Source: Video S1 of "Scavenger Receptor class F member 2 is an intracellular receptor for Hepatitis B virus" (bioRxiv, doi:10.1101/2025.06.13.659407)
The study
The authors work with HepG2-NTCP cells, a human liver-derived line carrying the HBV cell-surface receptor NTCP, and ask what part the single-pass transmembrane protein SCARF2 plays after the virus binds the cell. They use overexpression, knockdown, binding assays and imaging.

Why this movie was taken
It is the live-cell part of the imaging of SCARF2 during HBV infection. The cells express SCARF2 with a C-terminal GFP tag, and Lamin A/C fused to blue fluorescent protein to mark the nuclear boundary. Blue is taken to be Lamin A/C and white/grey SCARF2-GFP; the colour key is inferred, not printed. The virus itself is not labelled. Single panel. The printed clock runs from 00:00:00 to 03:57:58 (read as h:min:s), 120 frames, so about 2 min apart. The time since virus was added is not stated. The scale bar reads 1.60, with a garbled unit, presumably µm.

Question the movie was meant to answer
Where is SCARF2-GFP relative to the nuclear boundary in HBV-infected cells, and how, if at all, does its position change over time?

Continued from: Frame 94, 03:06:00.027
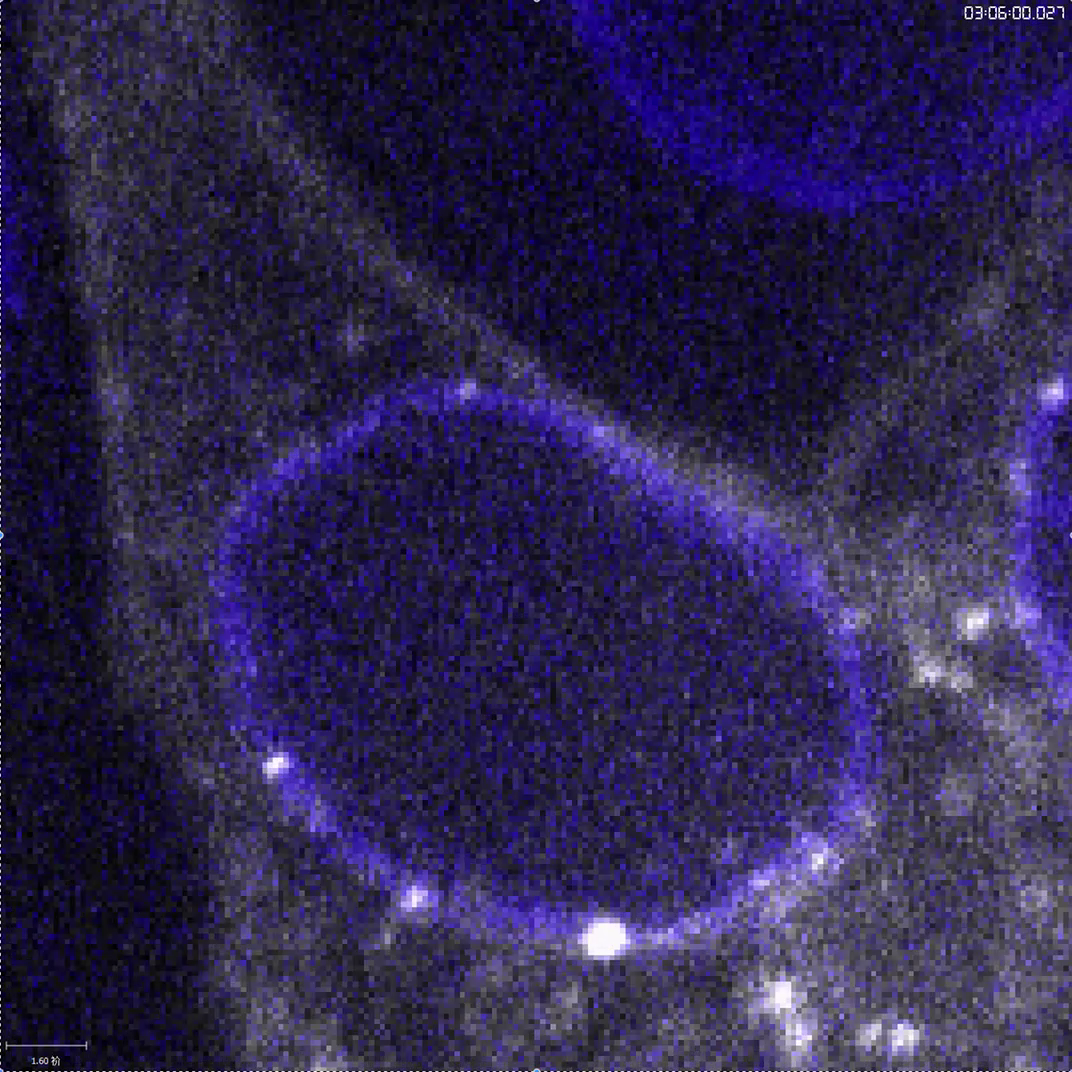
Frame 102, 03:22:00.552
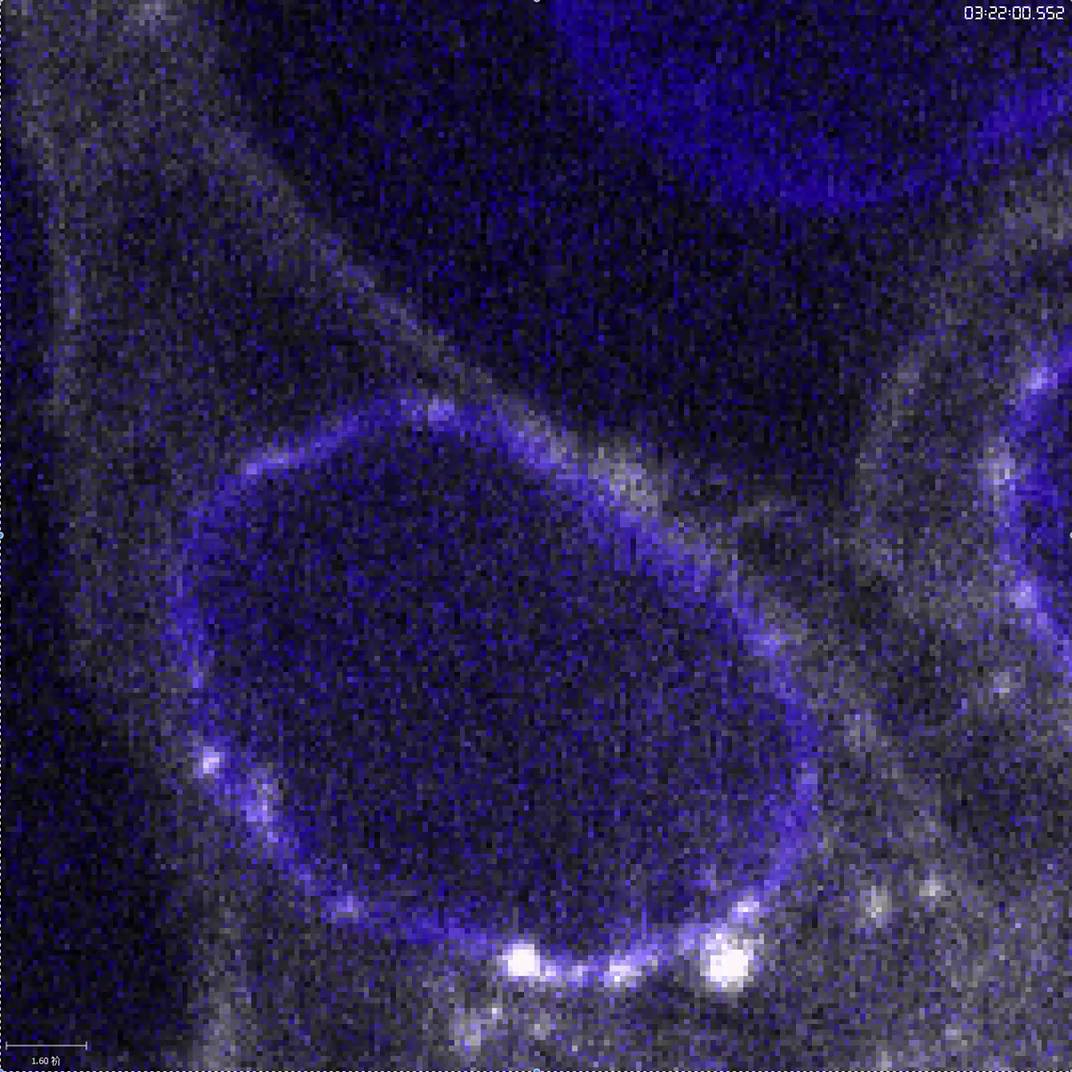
SCARF2 stays attached to the envelope while the nucleus both slides and turns. The underside focus moves about 1.6 µm, mainly toward the left cell edge, the top spot only about 0.7 µm, and the lower-right spot also drops toward the underside. Sites on every side of the nucleus swing the same way by about 4 to 6°, so they ride a rotating nucleus, as expected of tethered sites.

As the turn begins, two long-lived signals are lost. The left-underside spot, at one lamina position for over two and a half hours, is still distinct at 03:10 but weak from 03:12, and the punctum inside the lower-right lamina is no longer distinct after 03:06. They may have dispersed, or the turning nucleus may have carried them out of the focal plane.

Against the lower-right envelope, bright SCARF2 bodies change shape but remain close from 03:08, and one abuts the lamina at 03:18 and 03:22. This outlasts most earlier visits, although successive carriers could replace one another. New spots line the adjacent underside, but no frame resolves transfer. On the lower-left flank, a body at 03:20 has gone two minutes later, leaving a patch.

Faint SCARF2 haze spreads up to nearly 2 µm inside the lower-right lamina toward the end, while the lamina itself broadens there, favouring a tilted or folded envelope over nuclear entry. A SCARF2-poor gap opens beyond the right flank, probably as the cell borders part or an unlabelled neighbour intrudes.

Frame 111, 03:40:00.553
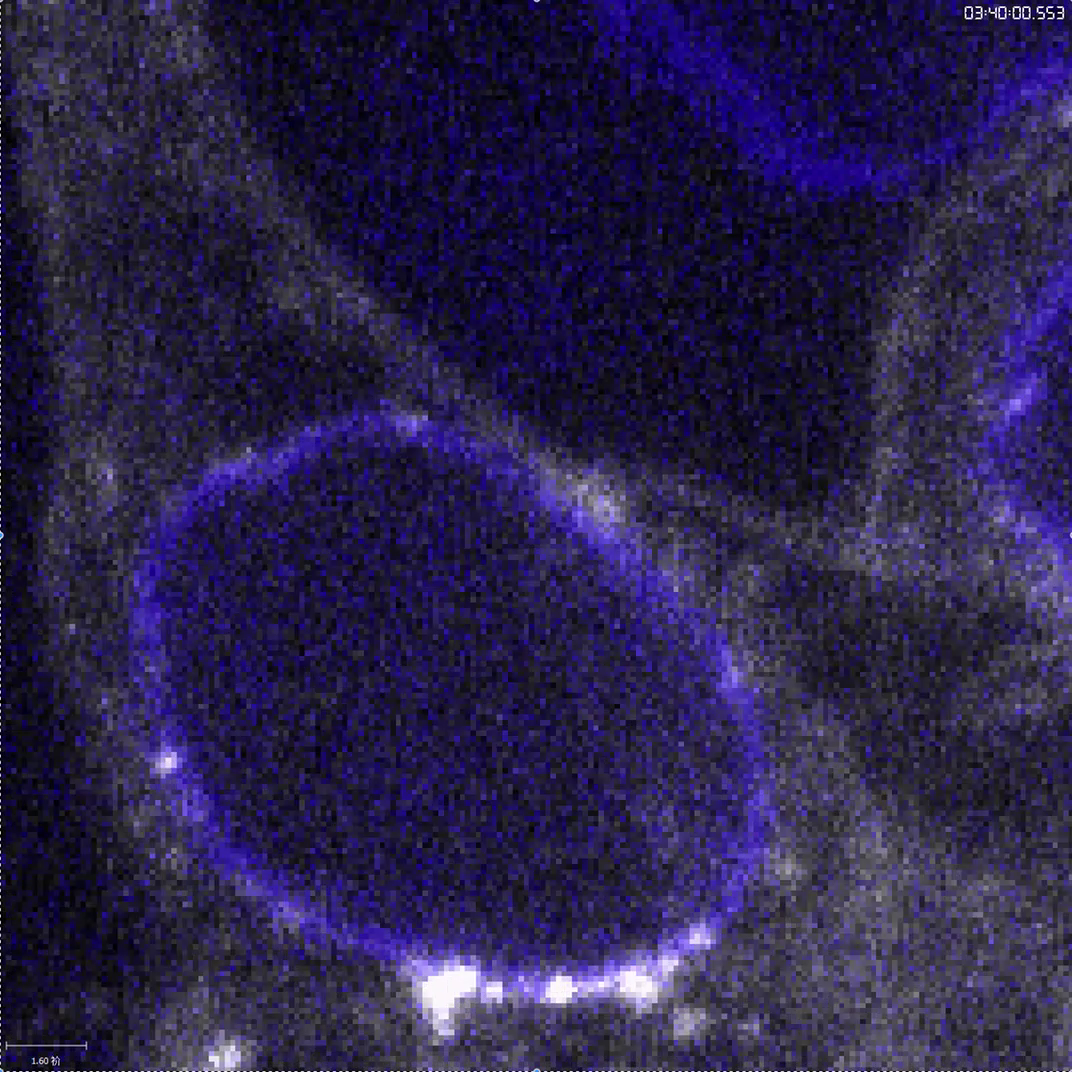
A SCARF2 body meets the persistent underside focus and for a few minutes enlarges it. At 03:34 a bright body lies about 1.2 µm below the focus. At 03:36 and 03:38 it, or another, sits about 1 µm away against its outer side, and by 03:40 the focus is a larger, lobed mass. Docking of that carrier would explain this, but its approach is sampled only every 2 minutes and fusion is unresolved. Bodies near the lower-right underside at 03:36 are followed by stronger spots on the lamina, so several carriers may have been delivered there, perhaps along perinuclear microtubules.

The earlier lower-right contact ended: its body is smaller and detached by 03:28, and none is evident by 03:32. Left-flank and left-underside visits were equally brief. The nucleus keeps sliding and turning, by about another 4°, with the spots retaining their order.

Faint haze inside the lower-right lamina still reaches nearly 2 µm inward around 03:28 to 03:32, where Lamin A/C is also raised inward of the edge, then dwindles as the lamina sharpens. That favours a tilted or folded envelope, though brief nuclear entry is not excluded.

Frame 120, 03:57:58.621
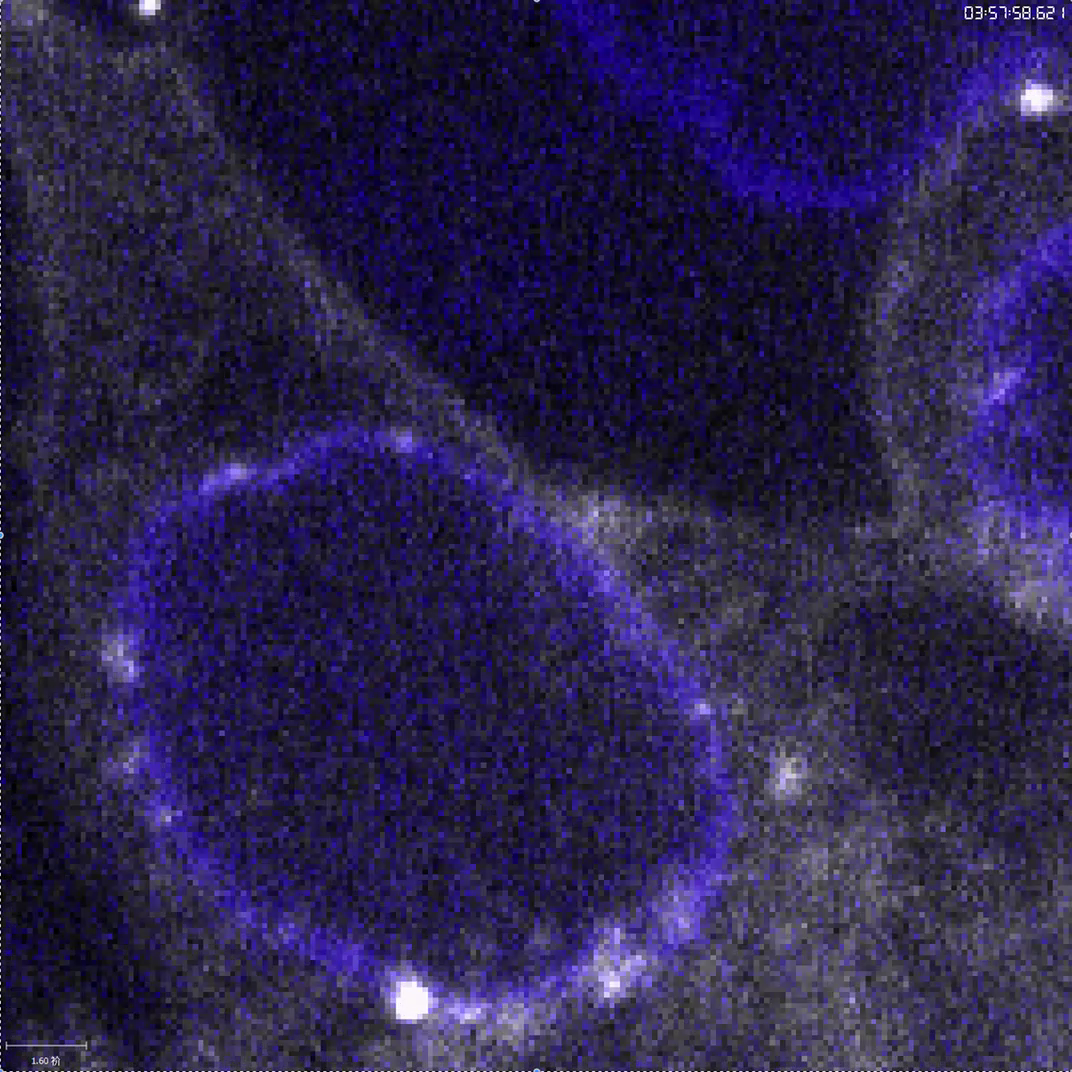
The SCARF2 accumulation at the underside focus proves transient. By 03:42 the lobed mass is again one compact focus, with a separate body about 1.6 µm away toward the lower left, probably the carrier leaving after about 6 minutes of close contact. A body still lies about 2 µm to the left at 03:46 and is farther off the envelope by 03:48. Without markers this is a visit rather than proven docking or delivery. The focus itself stays on the cytoplasmic side of the lamina as the nucleus slides another 0.7 µm.

The lower-right envelope gathers SCARF2 into a streak at 03:44, which breaks into dimmer patches. A body beside the right flank stays about 1 µm or more off the lamina from 03:46, so nearness does not always lead to contact. New spots reach the left flank by 03:56.

Haze inside the lower-right lamina clears by 03:46, and faint puncta return at the end where the lamina broadens, again favouring folds or tilt. SCARF2 ends the recording at a small set of long-held envelope sites, the bright focus with weaker lower-left, lower-right and top spots, amid brief visitors and without clear nucleoplasmic accumulation. Without labelled virus, labelled pores or an uninfected control, this movie cannot tie that behaviour to HBV or to pore docking.

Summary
SCARF2-GFP behaves as a membrane protein shared between an envelope or ER rim, the cell border and mobile carriers, probably endolysosomal. It already surrounds the nucleus at 00:00. Carriers rearrange between frames throughout, while several envelope spots hold position. Of three underside spots, the middle one brightens and disperses at 00:50–00:56 and the right one is lost by 01:12. The left one becomes a bright focus that stays on or just outside the lamina to the end. Weaker sites are also long-lived: left-underside from about 00:28 to 03:10, lower-right from about 00:46, top from about 01:12 and lower-left from about 01:50, the last three to the end. Carriers visit the envelope for minutes (00:08–00:10, 00:46, 03:36–03:40), or about 15 minutes at 02:14–02:30. The nucleus travels over 8 µm, unlike its neighbours, and turns mainly after about 03:10; the sites travel with it in order, which supports tethering. A faint punctum about 0.6 µm inside the lower-right lamina keeps its place from about 01:18 to 03:06. No frame resolves fusion or cargo transfer.

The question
The movie answers this partly. SCARF2-GFP is mainly outside or overlapping the lamin boundary, as a rim, puncta and cytoplasmic bodies (00:00, 00:40, 01:32). Its position changes through local contacts and departures; there is no steady inward movement, and association with the envelope predates the recording. Individual bodies do come to the envelope and pause, so migration and contact are seen. Docking on nuclear pores is not: pores are unlabelled and below the diffraction limit (PMC4159864). Signal inside the boundary is faint and confined to the lower-right side: a fixed punctum (about 01:18–03:06) and a haze reaching nearly 2 µm that comes with a broadened lamina (about 03:16–03:32). Folds or tilt are likely, though limited nuclear entry is not excluded. A single optical plane cannot place SCARF2 on one nuclear membrane. With unlabelled virus and no uninfected comparison, dependence on HBV is unanswered.

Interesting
1. A bright SCARF2 focus lasts to the end, centred roughly 0.3–0.4 µm outside the lamina, and weaker sites hold their places for two hours or more. The focus could be a tethered endolysosome, a compartment near the centrosome, or an aggregate from overexpression; the weaker sites could be ER–envelope contacts or pore-associated membrane. I am confident they persist but unsure what they are. Rab7, LAMP1, pericentrin and nucleoporin markers, photobleaching recovery and endogenous tagging would separate these.

2. One SCARF2 punctum stays at a fixed point about 0.6 µm inside the lower-right lamina for nearly two hours, apart from a few frames. In other cells, Rab7 late endosomes enter nuclear envelope invaginations (PMC5362417), and something similar may occur here. I am fairly confident of the signal, since it recurs at one place above the nucleoplasm noise, but not of its depth. Lamin A/C is not clearly raised there, and an envelope spot just above or below the plane could look the same. Fast z-stacks with an inner-membrane marker, or correlative electron microscopy, in infected and uninfected cells would test it.

3. The nucleus rotates about 12–14° between 02:36 and 03:58, nearly all after about 03:10, while sliding several micrometres. Four envelope sites around its whole edge agree, so shape change explains little of it. Cytoskeletal forces acting through LINC complexes could drive this; in migrating neurons nesprin-2 couples dynein and kinesin-1 to the nucleus (PMC11310688). Nocodazole, dynein inhibition or LINC disruption would test the mechanism and whether carrier visits depend on it.

